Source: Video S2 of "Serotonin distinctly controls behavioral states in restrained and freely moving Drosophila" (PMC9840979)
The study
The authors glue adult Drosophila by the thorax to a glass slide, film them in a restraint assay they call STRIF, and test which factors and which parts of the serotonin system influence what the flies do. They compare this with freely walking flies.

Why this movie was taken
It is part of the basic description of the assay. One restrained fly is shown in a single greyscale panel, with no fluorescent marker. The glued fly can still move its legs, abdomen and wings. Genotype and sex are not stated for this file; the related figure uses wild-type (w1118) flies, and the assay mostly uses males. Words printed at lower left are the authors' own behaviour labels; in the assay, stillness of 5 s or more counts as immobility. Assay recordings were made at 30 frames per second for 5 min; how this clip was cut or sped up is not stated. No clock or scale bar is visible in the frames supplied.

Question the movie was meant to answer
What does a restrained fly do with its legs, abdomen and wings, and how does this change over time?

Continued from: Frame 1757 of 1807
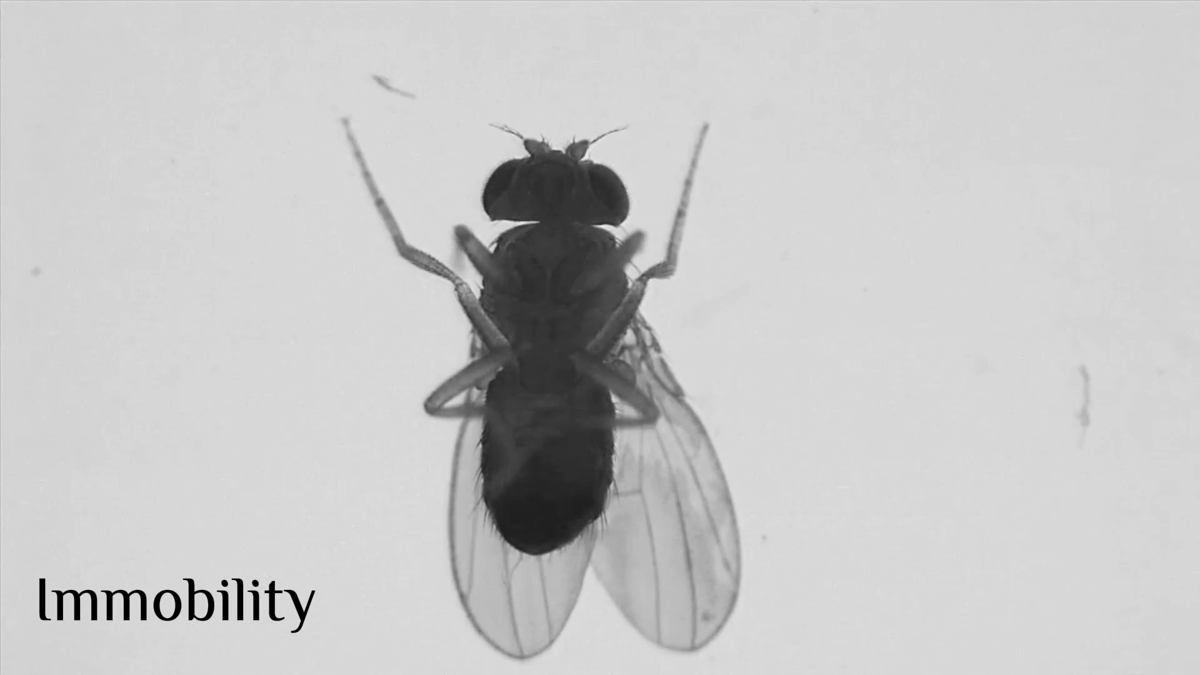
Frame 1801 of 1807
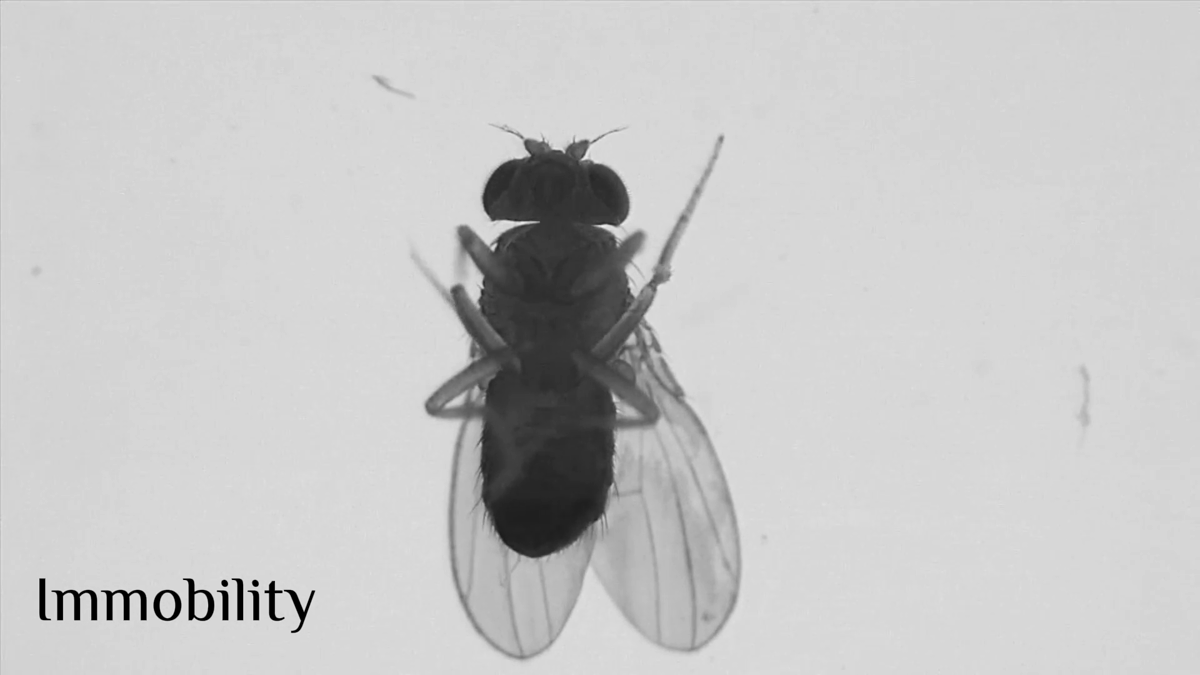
The fly ends its quiet by activating both midlegs, while the other legs stay folded. All legs keep their pose through frame 1786, so the stillness since 1643 lasts about 4.8 s if 30 frames per second, close to the 5 s immobility criterion. The usually still midleg moves first, its lower part tilting outward by 1794, and by 1801 the other has folded sharply, its end blurred and foreshortened as it swings out of the focal plane. The abdomen shifts only slightly and shows no curl.

The two midlegs move in different ways within about 0.5 s, so drive has probably reached both sides of the middle leg circuits without imposing one pattern. Passive settling is unlikely after such steady tone. Because each midleg moves here, glue or injury cannot fully immobilise either. The same outward tilt of the same midleg was the first movement of the second struggle, and the first struggle also began with a midleg, so this may be the onset of another bout, but it could equally be an isolated twitch; the immobility label is still shown.

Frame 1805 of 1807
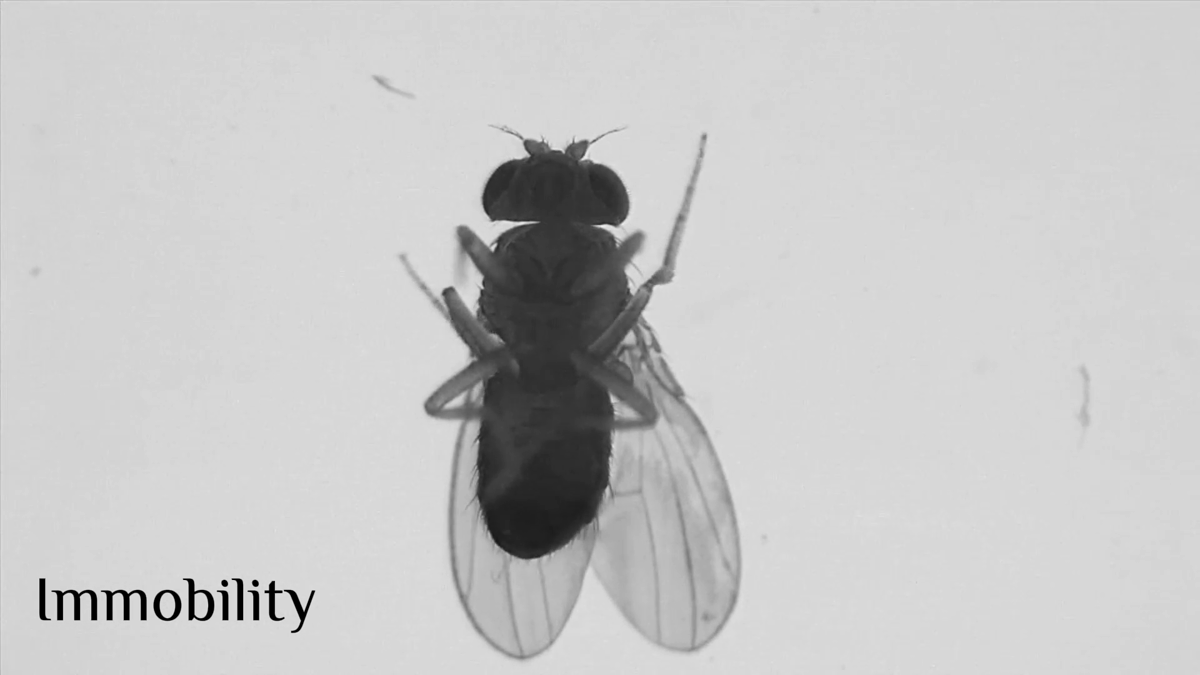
The fly keeps its middle leg circuits active for another 0.13 s (if 30 frames per second) and now tilts its abdomen slightly to one side. The midleg that had just folded swings its femur a little outward, and its lower leg returns to sharper focus, so it is coming back toward the focal plane. The opposite midleg's lower part swings back close to its resting line, so its outward tilt was brief, as it was at the start of the second struggle. The forelegs and hind legs hold their folded pose, so drive is still largely confined to the middle segment.

Continued movement in both midlegs makes a single isolated twitch less likely. The small abdominal lean recalls the shift of leg and abdomen at frame 49, just before the first bout, and probably reflects uneven drive to left and right abdominal muscles, not a thrust, since the abdomen does not shorten. Rising arousal is a plausible cause, but the clip ends before a struggle could confirm it, with the immobility label still shown.

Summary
The restrained fly alternates between quiet and long bouts of struggling. Motor circuits in its ventral nerve cord drive the legs and abdomen, probably switched by arousal and by descending commands from the brain. At an assumed 30 frames per second, the clip lasts about 60 s. The fly is nearly still until about 1.6 s, struggles until about 19 s, and is quiet to about 27 s. It struggles again from then to about 53 s, then rests until both midlegs move at about 59.7 s.

During struggling, the legs reach, fold and swing in changing combinations rather than a fixed gait. Six clear abdominal curls punctuate this, near 5.5, 12, 13.5, 32, 37 and 50 s, each shortening the abdomen by about 40%. Each bends it toward the belly, holds it for about 0.4–0.8 s, then straightens it in about 0.2–0.4 s. Two shallower, unlabelled flexions and a sideways lean mark the start of the second bout, so abdominal drive is graded. Drive is also selective: legs can work without the abdomen, and some legs hold tone while others move. Serotonin's contribution is not visible here.

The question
The movie answers this partly. The legs fold and hold in quiet (frames 1, 593–813, 1643–1786), and reach, spread and refold in struggling (57–555, 821–1567). The abdomen mostly stays straight but makes brief curls (161–195, 357–385, 401–433, 953–993, 1107–1139, 1485–1523), all within mobile periods. The wings stay folded back throughout, with no visible flight or wing extension. Over time, behaviour switches between states within seconds, with no clear trend. Hind-leg rubbing is possible (near 1297) but unproven. One fly over about a minute, perhaps edited, cannot give typical rates, bout lengths or causes.

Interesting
1. The wings stay folded although most feet lack ground. In tethered flies, losing foot contact often triggers flight. Here one midleg foot seems to reach the slide, since a loose fibre moves when that foot visits and otherwise stays put, and such contact might hold flight back; restraint or glue could also do so. In another glued fly of this study a wing bends as a hind leg crosses it, so glue does not always pin the wings. I am confident of the absence, unsure of the cause. Record flight-muscle activity with the feet fully clear of the slide, and compare with pin-tethered flies given an air puff.

2. The hind legs repeatedly fold, then spread with an abdominal curl (first, third, fifth and sixth). This could be a shared push command, although bending may displace the legs. Confidence is moderate. Track joints at high speed across many flies, and test whether activating candidate descending neurons evokes both movements together.

3. One midleg cycles often while its partner barely moves, yet that partner makes the first visible movement before the second struggle (817) and again near the end (1793). The asymmetry could reflect individual motor bias, mild injury, uneven gluing or a foot resting on the slide. Confidence in the asymmetry is high, in its meaning low; two early movements may be chance. Reglue the same flies clear of the slide, see whether the bias persists, and test whether a midleg shift predicts bout onset.

